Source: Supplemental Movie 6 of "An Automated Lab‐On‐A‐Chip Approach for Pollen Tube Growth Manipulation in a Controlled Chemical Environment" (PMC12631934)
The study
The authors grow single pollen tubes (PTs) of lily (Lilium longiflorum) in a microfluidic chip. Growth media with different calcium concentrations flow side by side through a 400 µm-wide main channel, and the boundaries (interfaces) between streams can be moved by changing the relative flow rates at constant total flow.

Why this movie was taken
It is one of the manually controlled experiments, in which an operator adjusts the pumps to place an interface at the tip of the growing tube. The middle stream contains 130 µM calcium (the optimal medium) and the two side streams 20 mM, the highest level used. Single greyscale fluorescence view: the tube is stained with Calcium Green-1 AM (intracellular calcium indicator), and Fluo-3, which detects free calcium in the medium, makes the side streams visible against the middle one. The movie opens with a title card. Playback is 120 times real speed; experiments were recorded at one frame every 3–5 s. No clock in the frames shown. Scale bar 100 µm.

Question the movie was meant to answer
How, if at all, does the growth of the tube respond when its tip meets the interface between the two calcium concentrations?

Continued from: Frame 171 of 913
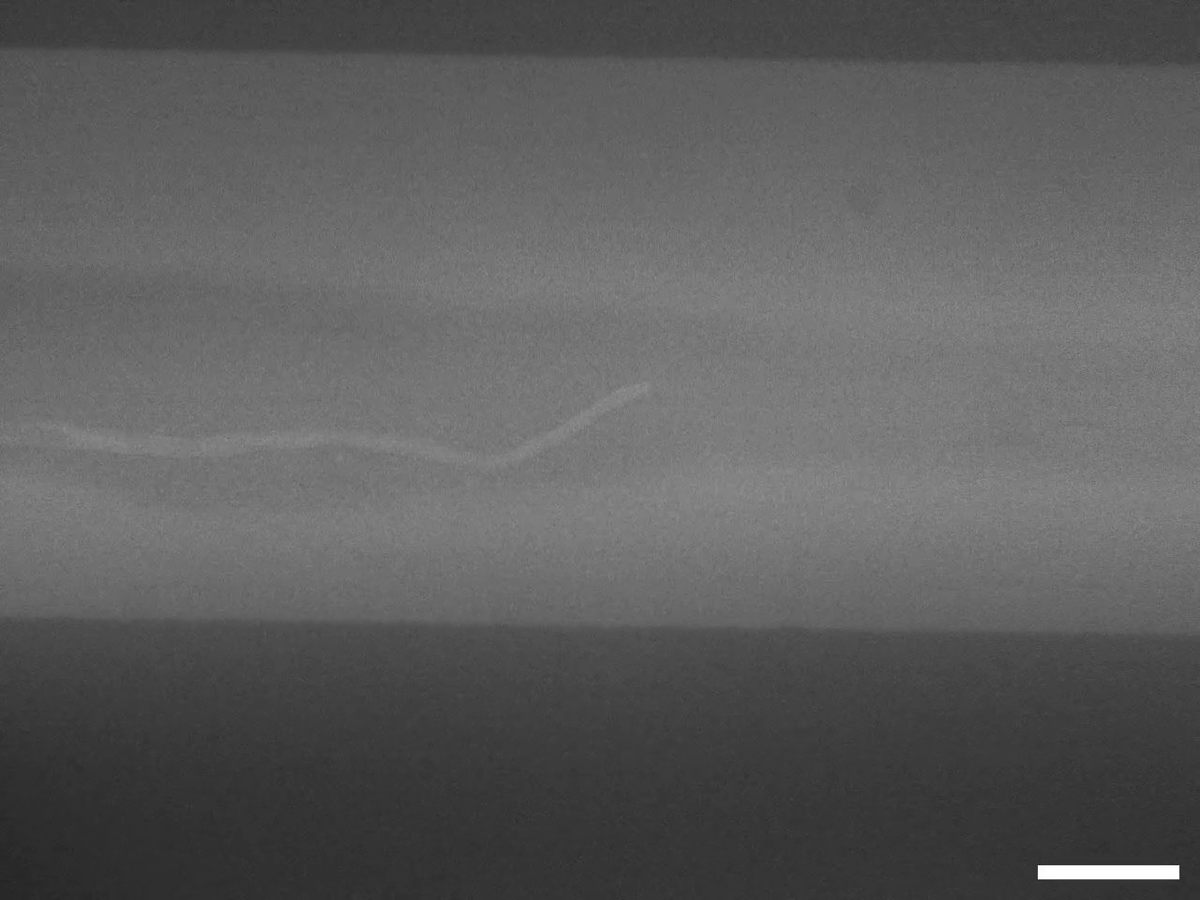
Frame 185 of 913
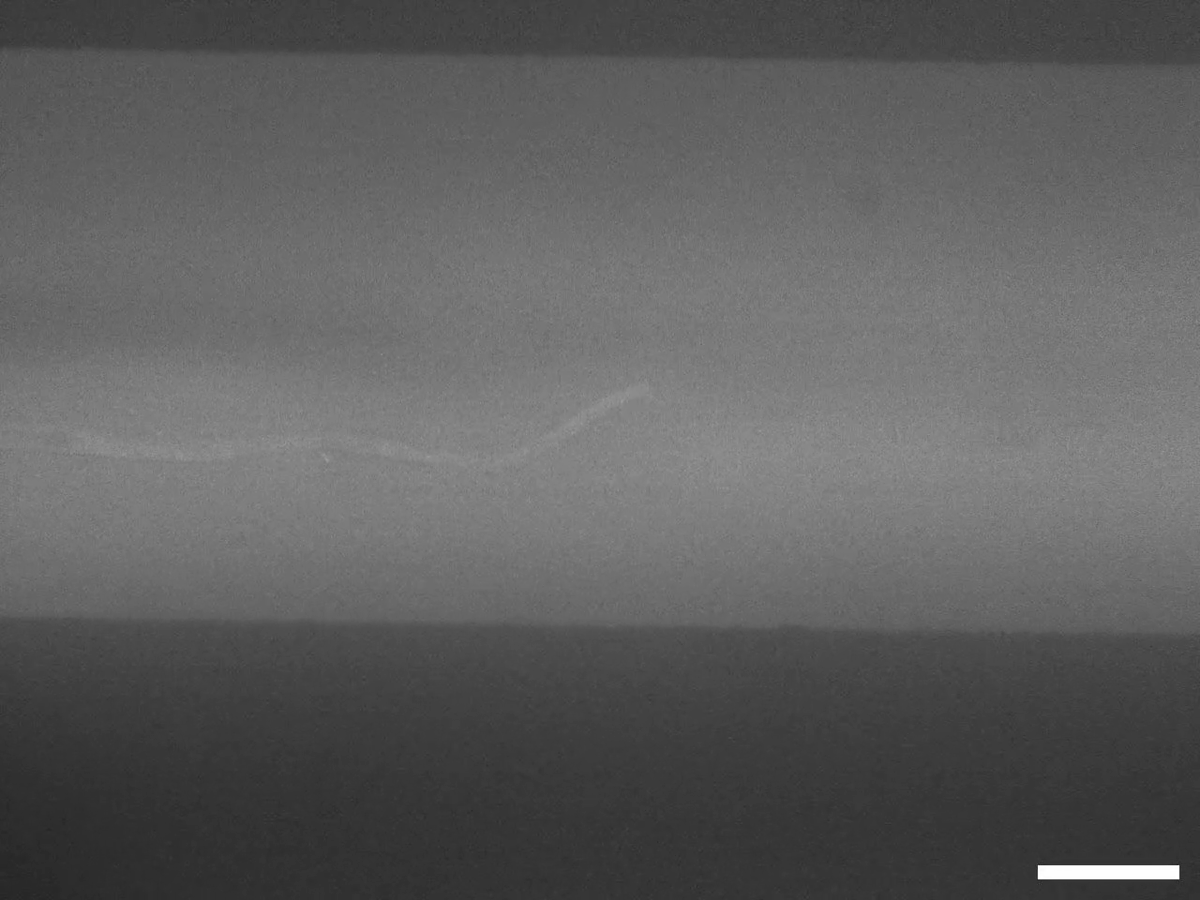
The tube is now bathed in 20 mM calcium along most of its shank, and its visible length has changed little. Over the first 15–25 s, the stream opposite the one used earlier swept across the shank, then held. Its edge blurs near the apex, so tip exposure is uncertain, but the calcium gradient across the tip has probably reversed: the previously challenged flank now faces what remains of the 130 µM band.

The apex appears to advance no more than 1–2 µm in about 42–70 s, against roughly 3–8 µm at its recent pace. That could be a pause, but the bright medium lowers the contrast of the thin apex and has already hidden a few micrometres of it once, so a true slowdown cannot be claimed. The shank shifted by a micrometre or two, passively with the flow; the old bend looks rounder mainly because it is faint against the glow.

The tip keeps its flatter heading, so the slight turn has survived the loss of the stream that preceded it. The shank's weaker contrast reflects brighter Fluo-3 medium around it, not evidence of falling cytosolic calcium.

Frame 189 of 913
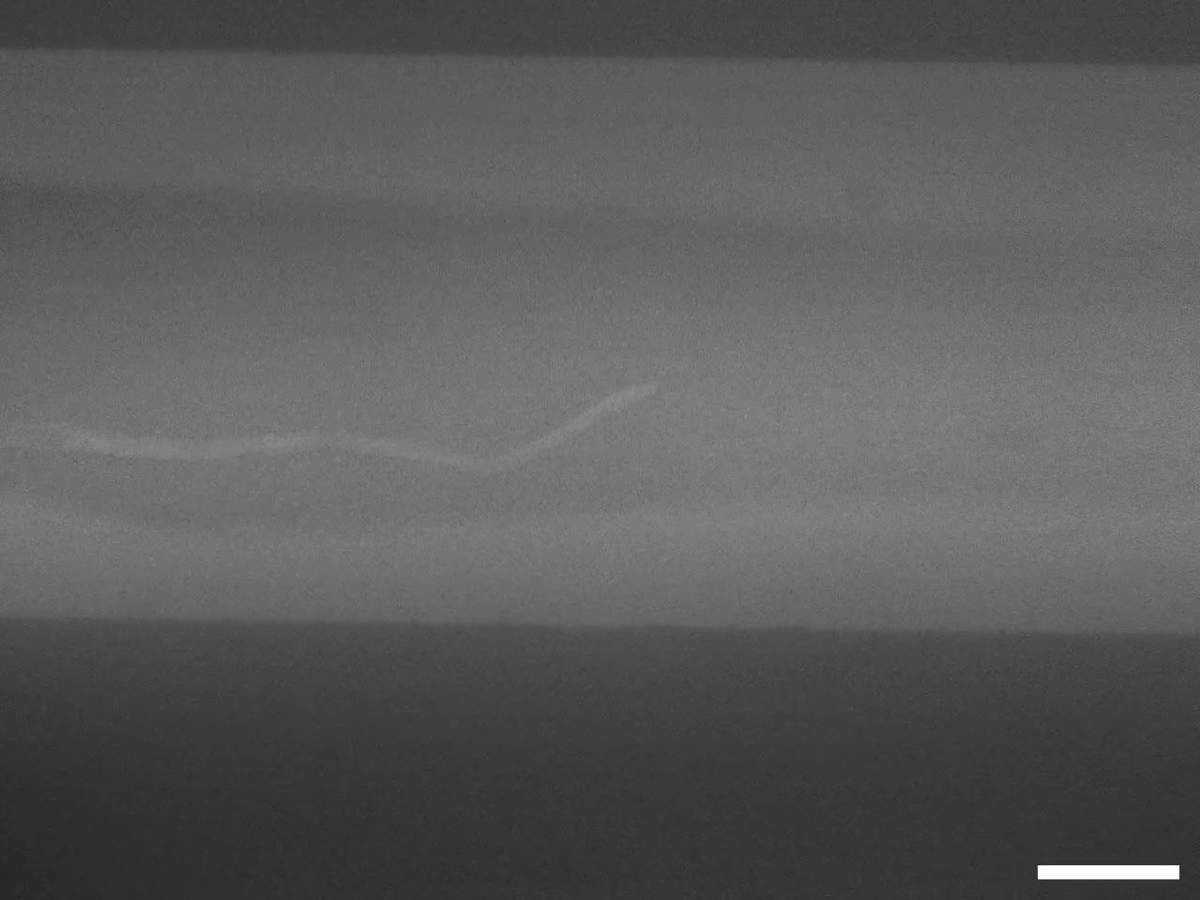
The tube has been returned to the low-calcium middle stream after about a minute or less of high calcium along its shank, and it shows no sign of having been arrested. Over about 12–20 s the interface behind it withdrew to roughly 50 µm from the shank, while the one ahead retreated to more than 100 µm from the apex. Any sideways calcium difference across the tip should now be weak.

The visible apex moved forward by some 4–8 µm, far more than growth could add in this time, while the old bend moved no more than about 3 µm. Most of that length was therefore probably built during the bath and hidden by the bright medium, so the apparent standstill was at least partly an imaging effect and growth probably carried on. The last 15 µm or so still runs at about 16–20°, against about 30° for the wall behind, so the slight turn made during the long contact has been kept in the wall.

Shank contrast recovered as the Fluo-3 medium left, supporting background glow rather than a fall in cytosolic calcium. Calcium Green-1 shows no distinct apical change.

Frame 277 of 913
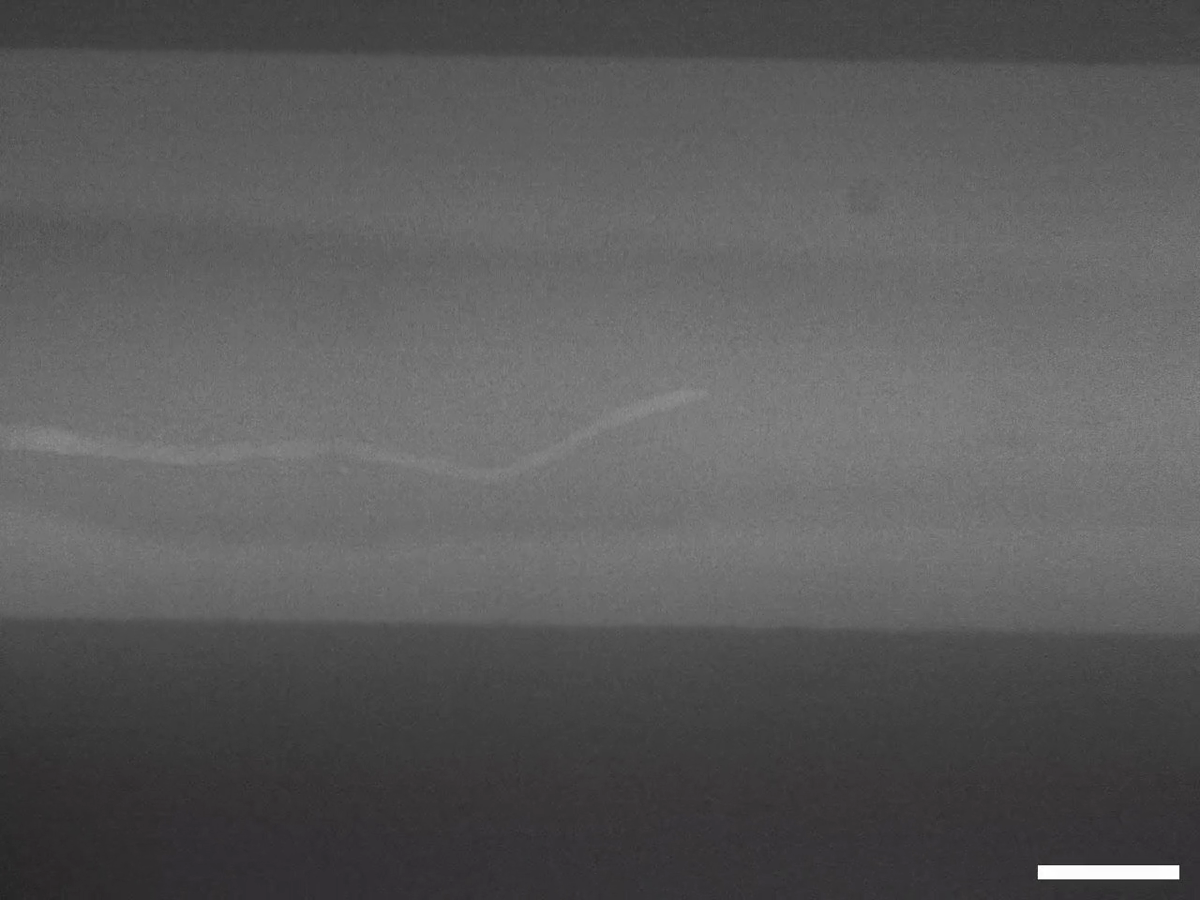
The tube is growing steadily in the 130 µM middle stream, so the recent bath of 20 mM calcium along its shank caused no lasting arrest. From the old bend to the apex it gained roughly 35 µm in about 4.5–7 minutes, or some 5–8 µm/min, with no obvious pause.

The new wall first carries on at about 20°, the heading set during the long contact, and then curves a little further toward the channel axis, to about 10° at the apex; the older wall just beyond the bend still stands at about 30°. Because growth has kept and extended this curve, flow-bending of a flexible tip cannot explain it, and the growth site has probably stayed shifted slightly away from the stream ahead.

That does not make high calcium the cause. The interface ahead stayed roughly 100 µm away while the last part of the curve formed, so this could be a delayed effect of the earlier contact or normal wandering like that recorded in the shank. Calcium Green-1 shows no resolvable one-sided rise to decide between them.

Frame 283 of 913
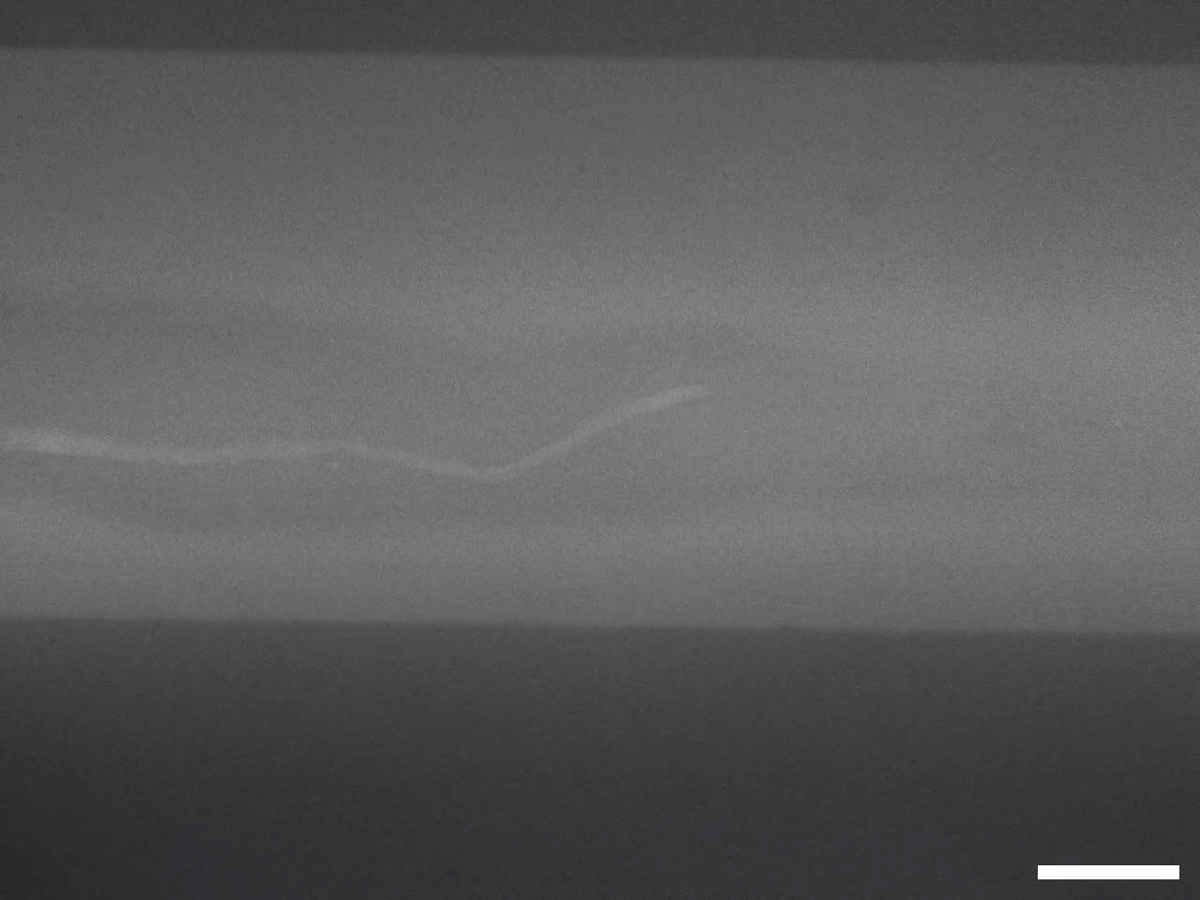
The tip is being approached by high calcium a third time, again on the flank facing the stream ahead, but the tube has not yet had time to answer. Over about 18–30 s the operator brought that interface from roughly 100 µm to some 30–45 µm from the apex, mostly in the first half of the interval. The opposite stream also edged about 10 µm nearer the shank, so the 130 µM band has narrowed around the cell.

At its recent 5–8 µm/min the apex would gain only about 1.5–4 µm; the tip and old bend shifted no more than that, so neither continued growth nor a pause can be claimed. The gentle curve and roughly 10° heading persist. This curve predates the new approach, so only further bending can be credited to it.

The interface bulges outward beside the apex, which supports the idea that the tube deflects the flow and keeps some low-calcium medium around its tip. Calcium Green-1 shows no resolvable apical change.

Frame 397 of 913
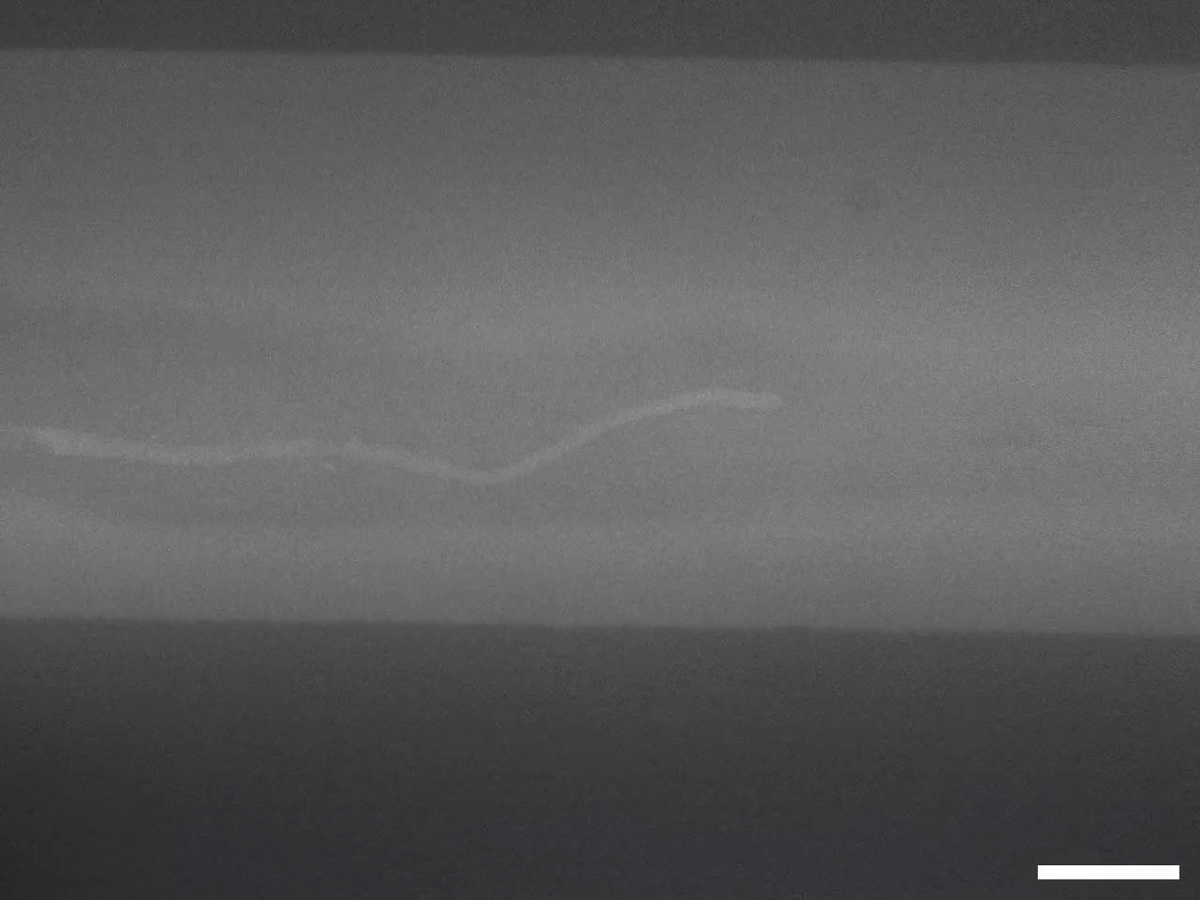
The tube has now made a real turn by growth: its new wall arcs away from the 20 mM stream ahead. The apical heading went from about 10° toward that stream to roughly 5–10° away from it, while the old bend barely moved, so passive flexing cannot explain the arc. The growth site has probably shifted toward the low-calcium flank.

The tip first added perhaps 10 µm in 2–3 minutes, with the high-calcium edge close by, then about 40–45 µm in the next 4–6 minutes as it levelled and curved away. The slower start could reflect one-sided pectin stiffening or altered influx, or normal rate variation. Turning during sustained proximity favours a calcium response, but the curve began before this approach, so wandering remains possible.

The Calcium Green-1 labelled cytoplasm still fills the old shank with about the same contrast as at the start. No one-sided apical signal is resolvable.

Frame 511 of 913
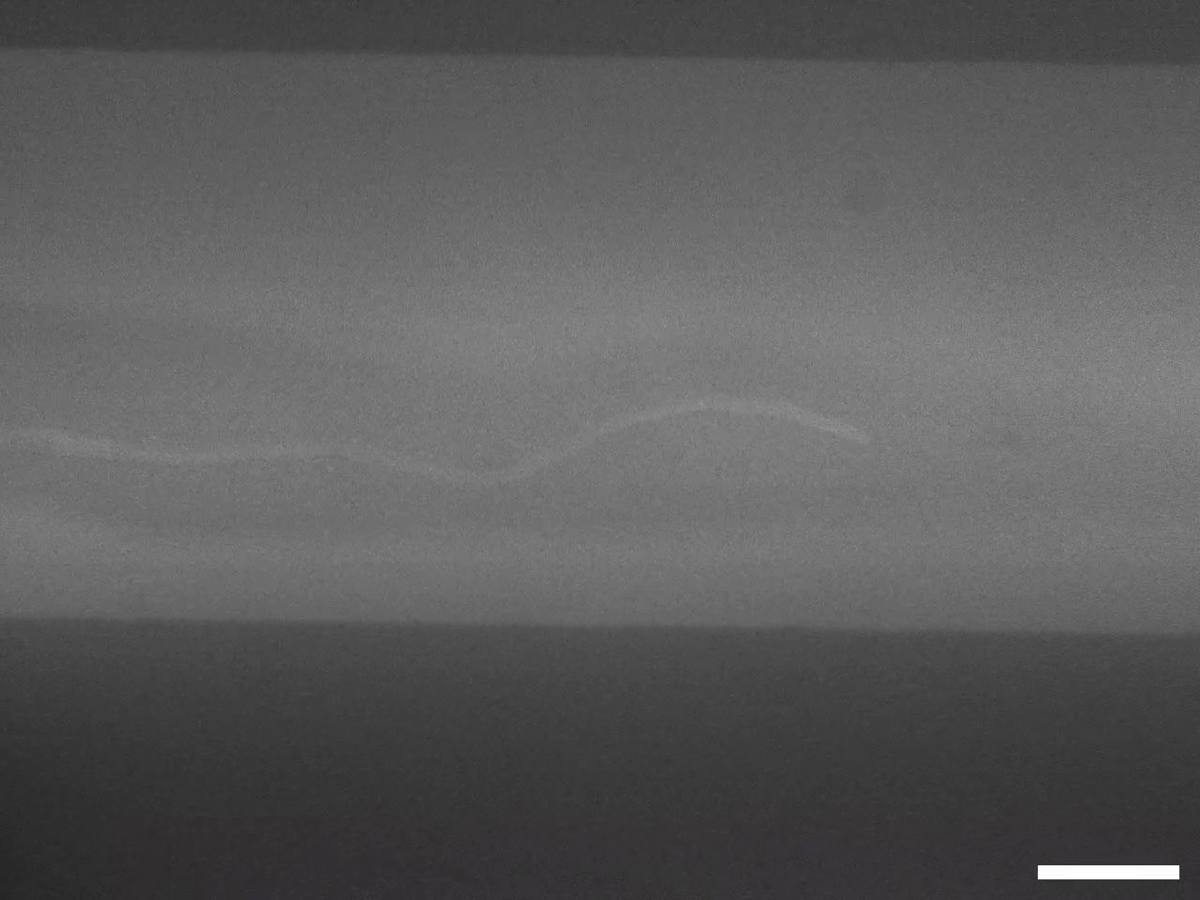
The tube is deepening its turn away from the 20 mM stream, and it is doing so without slowing. Its apex advanced about 65 µm in roughly 6–9.5 minutes, some 7–12 µm/min, in nearly even steps. The heading meanwhile steepened from 5–10° to about 25–30° away from that stream. The older wall moved only several micrometres, so the added curve is mostly new growth. Gradual bending suggests that secretion stays biased toward one flank, by weaker wall stiffening there or by uneven calcium influx.

The interfaces barely moved, so this is one sustained exposure rather than a new stimulus. The turn also continued as the tip left the edge, perhaps because the growth site keeps its bias; wandering remains possible. The tube now heads toward the opposite 20 mM stream, some 50–60 µm away, and turning back there would favour avoidance.

Calcium Green-1 contrast in the old shank has begun to fade while the surrounding medium kept its brightness, so the Fluo-3 glow is not the reason; bleaching, or cytoplasm moving forward with the tip, could be. Near the apex contrast is unchanged, and no one-sided signal is resolvable.

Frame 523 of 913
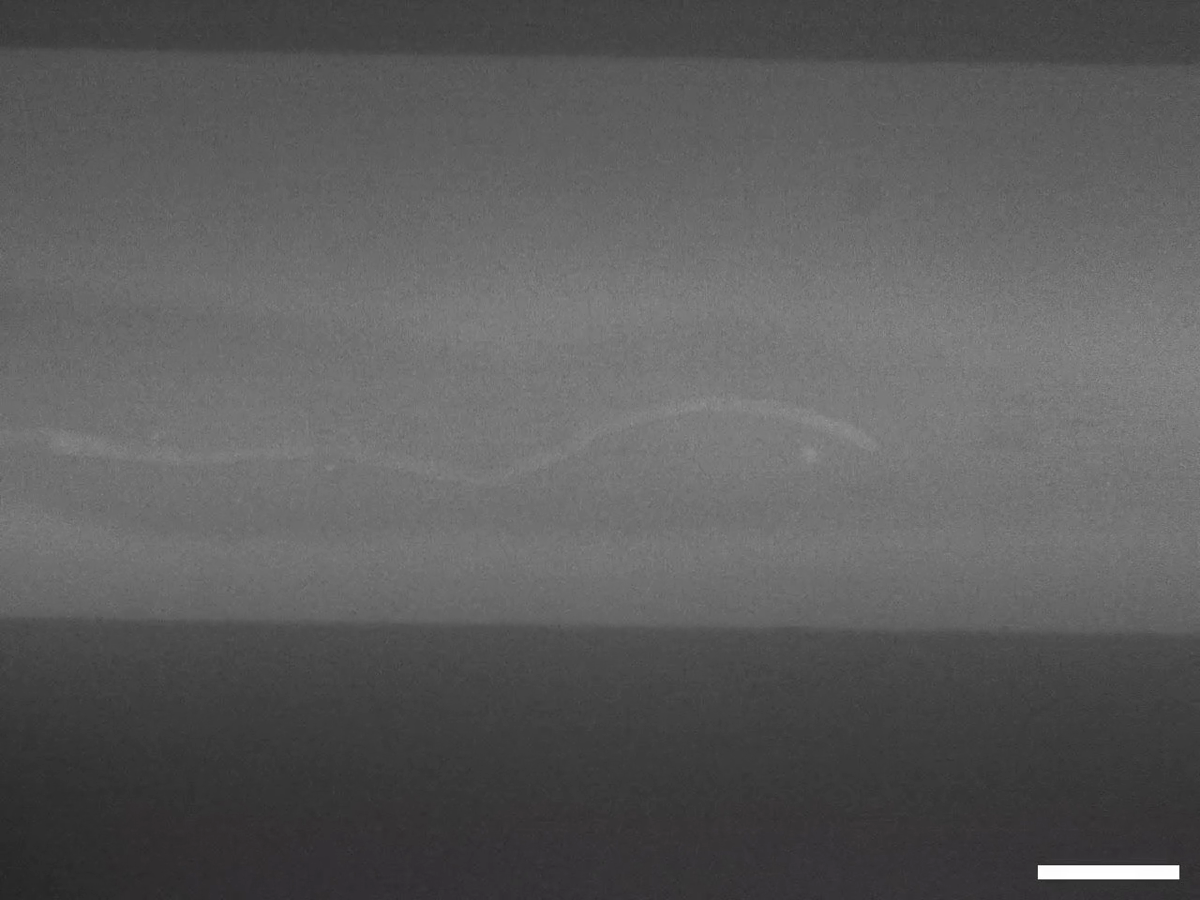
The tube is still growing and turning away from the first high-calcium stream, with no sign yet of a response to the opposite one. Its apex gained roughly 5–8 µm in about 36–60 s, much the same pace as before. The old bend and the crest of the arc stayed in place, so this is new wall rather than tube displacement. The heading near the tip is about 30°, so the growth site probably remains biased toward the same flank.

Both interfaces held nearly steady, and the opposite 20 mM stream still lies some tens of micrometres ahead. Continued bending without a new approach fits a persistent polarity bias, but does not establish that calcium set it.

A fluorescent particle drifted in and came to rest about 20 µm to the side of the tube, still short of the tip; it did not emerge from the apex, so it is no evidence of bursting or branching. Calcium Green-1 shows no resolvable one-sided change.

